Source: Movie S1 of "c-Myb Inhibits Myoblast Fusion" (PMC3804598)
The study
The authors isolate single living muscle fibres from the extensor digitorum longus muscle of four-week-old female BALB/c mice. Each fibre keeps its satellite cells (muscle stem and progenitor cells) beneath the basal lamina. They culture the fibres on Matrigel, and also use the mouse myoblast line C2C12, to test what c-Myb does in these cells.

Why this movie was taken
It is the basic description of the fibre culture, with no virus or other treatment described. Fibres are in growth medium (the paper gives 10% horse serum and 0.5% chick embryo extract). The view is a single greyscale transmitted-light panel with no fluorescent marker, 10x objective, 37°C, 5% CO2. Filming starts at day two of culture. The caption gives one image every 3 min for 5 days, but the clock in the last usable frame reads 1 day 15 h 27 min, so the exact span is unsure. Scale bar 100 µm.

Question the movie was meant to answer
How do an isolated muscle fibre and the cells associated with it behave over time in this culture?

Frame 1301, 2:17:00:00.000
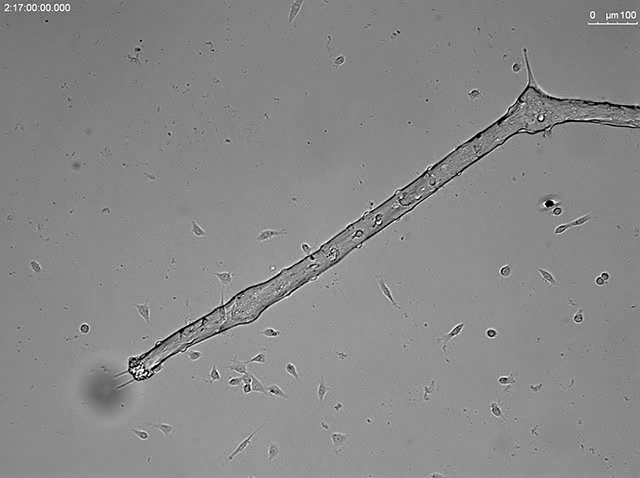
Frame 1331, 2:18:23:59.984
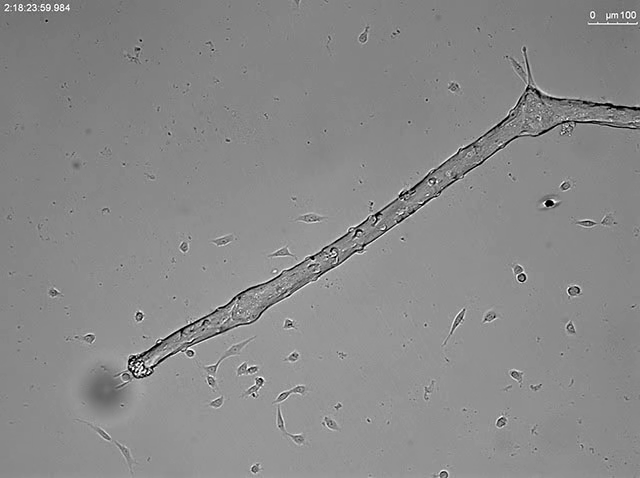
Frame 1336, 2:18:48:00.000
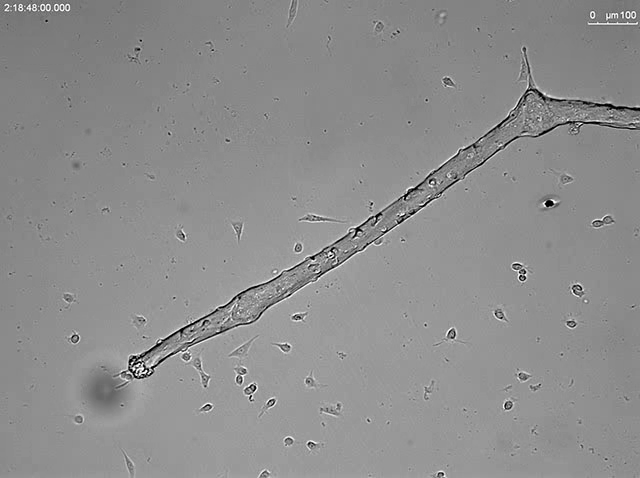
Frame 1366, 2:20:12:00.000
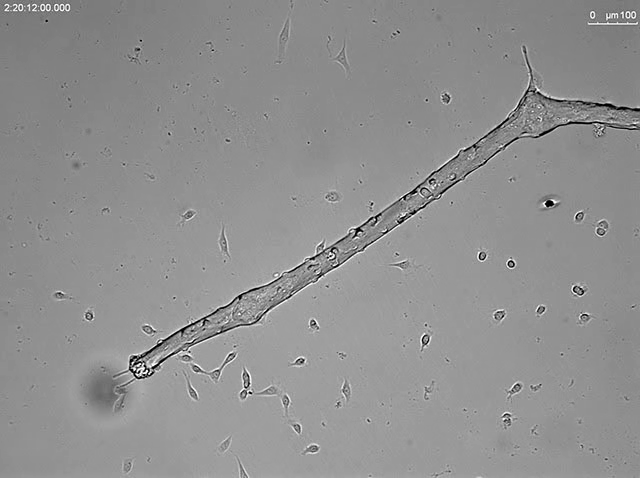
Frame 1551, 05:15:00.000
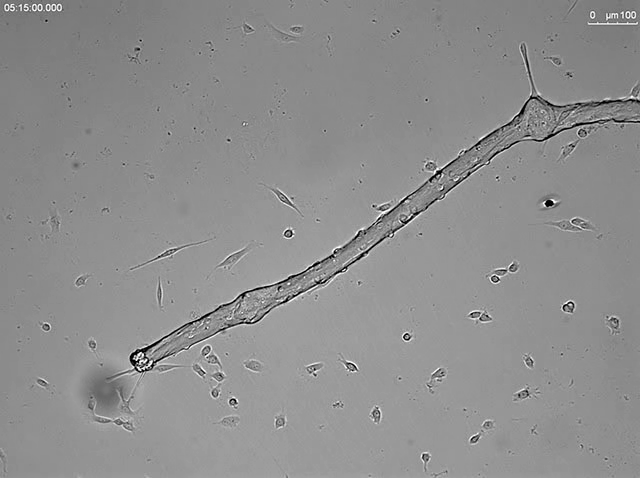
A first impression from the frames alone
The corner strand extends outward, carries a progenitor, then becomes thicker at its far end. Seen: the strand's tip moves outward by frame 1301 while the fibre withdraws. A progenitor lies along it and then on it (frames 1331-1342) and slides to its base by 1366. From about frame 1533 its outer part shows a double outline, and later it is a club that widens away from the fibre. A passive tether should thin as it is stretched. Inference: it may be or contain a living cell, or be a fibre sprout or sleeve of lamina colonised by progenitors.

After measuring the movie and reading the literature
Shrinking muscle fibre extends a club-ended strand
In one cultured mouse muscle fibre, the pointed remnant of a bent corner first retreated, then lengthened about 40 µm over ground the fibre had left and slowly swelled into a club; one of two other strands on the same fibre also lengthened and broadened, and what the strands are made of is untested.

What the strands are made of cannot be tested here: there is no label for membrane, laminin, actin or nuclei. All counts come from one fibre with three strands.

The fibre begins sharply bent. As it straightens, the outside of the bend stays attached and is drawn into a wedge. From about frame 701 to 1085 the wedge's tip slips back about 30 µm. It then reverses and advances about 40 µm by frame 1421, near 2.4 µm/h, while the fibre body recedes, and holds there. A tracked landmark moved less than a pixel.

The advance retraces the retreat to within about a pixel and ends inside the area the fibre once covered. Something left behind may guide it: residual matrix, or a thread too thin to see. Signal ahead of the tip was no different from background in four of four time windows, but the filtering described in the Methods and the 10x lens limit that test.

The outer part then widens from about 4 to nearly 12 µm, and the proximal end of its clear interior creeps about 43 µm toward the fibre. A tether that only stretches does not explain this, so that part of the first reader's reasoning holds. Some measurements pull the other way: the inner part thinned before it thickened, and the outer width and estimated volume declined late. Background sharpness also drifted, though nearby debris kept its size during the main widening.

The progenitor climbs on, bends the strand, walks to the base and returns to the fibre; the bulb at the tip predates it. It is a visitor, not the source of the club, as far as can be seen.

Of two strands at the fibre's left end, the upper advanced about 18 µm by frame 1617 and looks broader and double-edged from about 1850. The lower kept a near-fixed tip and was bent while cells were on it. So advance occurs in two of three strands, and the full retreat-advance-club sequence in one. Movies S2 and S3 cannot test it.

The source paper does not discuss it in the passages read; Fig S2 shows a similar-looking strand without comment. End sprouting of cultured adult fibres is already known (PMC12581944). A fibre sprout is the best reading, at about 50%; a filled tether or a hidden cell remain open. Possibly new is only the sequence at the corner.

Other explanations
1. Passive tether left by retraction, later filled by cytoplasm or fluid (about 27%). For: retraces the retreat path and ends inside the old outline; lower left tip near fixed; inner part thins while the base recedes. Against: no thread seen ahead of the tip, within the limits above; stretch alone does not add width.
2. A progenitor or early myotube inside the strand or a lamina sleeve (about 17%). For: spindle-like clear interior with a tapered end creeping toward the fibre at about 2.7 µm/h; cells touch the tip (1181) and cross the shaft (1341-1361). Against: no cell disappears into it in images kept every 12 min, and the visitor leaves; no nucleus resolved. Entry from beneath the lamina would be unseen.
3. Focus, drift, filtering or splice artefact (about 4%). For: sharpness drifts by about 40% over the whole period. Against: stable landmark and debris, smooth growth through the clock restart.
4. Unrelated cell beside a thin strand (about 2%). Against: one continuous outline growing from a small bulb.

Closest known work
Nearest, PMC12581944 (opened, passages): isolated mouse FDB fibres cultured in 2D for 7 days sprout at their ends, a marker of dedifferentiation, more so in high serum. Same: sprouting of a cultured adult fibre on a flat adhesive surface with serum. Differs: FDB rather than EDL; classified from still images. Left as possibly new: retreat then advance at a lateral corner, retracing the old footprint, and widening from the far end (1 strand). The older work it cites (Bekoff and Betz 1977; Brown and Schneider 2002; Ravenscroft 2007; Renzini 2018) was not read; Bekoff and Betz is not in the open collection. So absence in print is not established.
PMC3157006 (opened, passages): time-lapse of satellite cells on fibres; no fibre sprout in the passage returned.
PMC2904708 (opened, passages): young myotube plasticity; no match in the passage returned.
PMC6706169 (search hit, not opened): single-fibre culture protocol.

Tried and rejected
Drift or focus as the main cause. A visible thread ahead of the tip: not found, with limited sensitivity. The visiting progenitor becoming the club: it leaves. An unrelated cell beside the strand: none seen. Repeat in Movies S2 and S3: not testable. Failed measurements: three of four landmark boxes; first automatic tip and width trace of the upper left strand, its tip replaced by; its width remains unmeasured. My earlier by-eye figure of 30 µm for the upper left advance is replaced by about 18 µm by frame 1617.

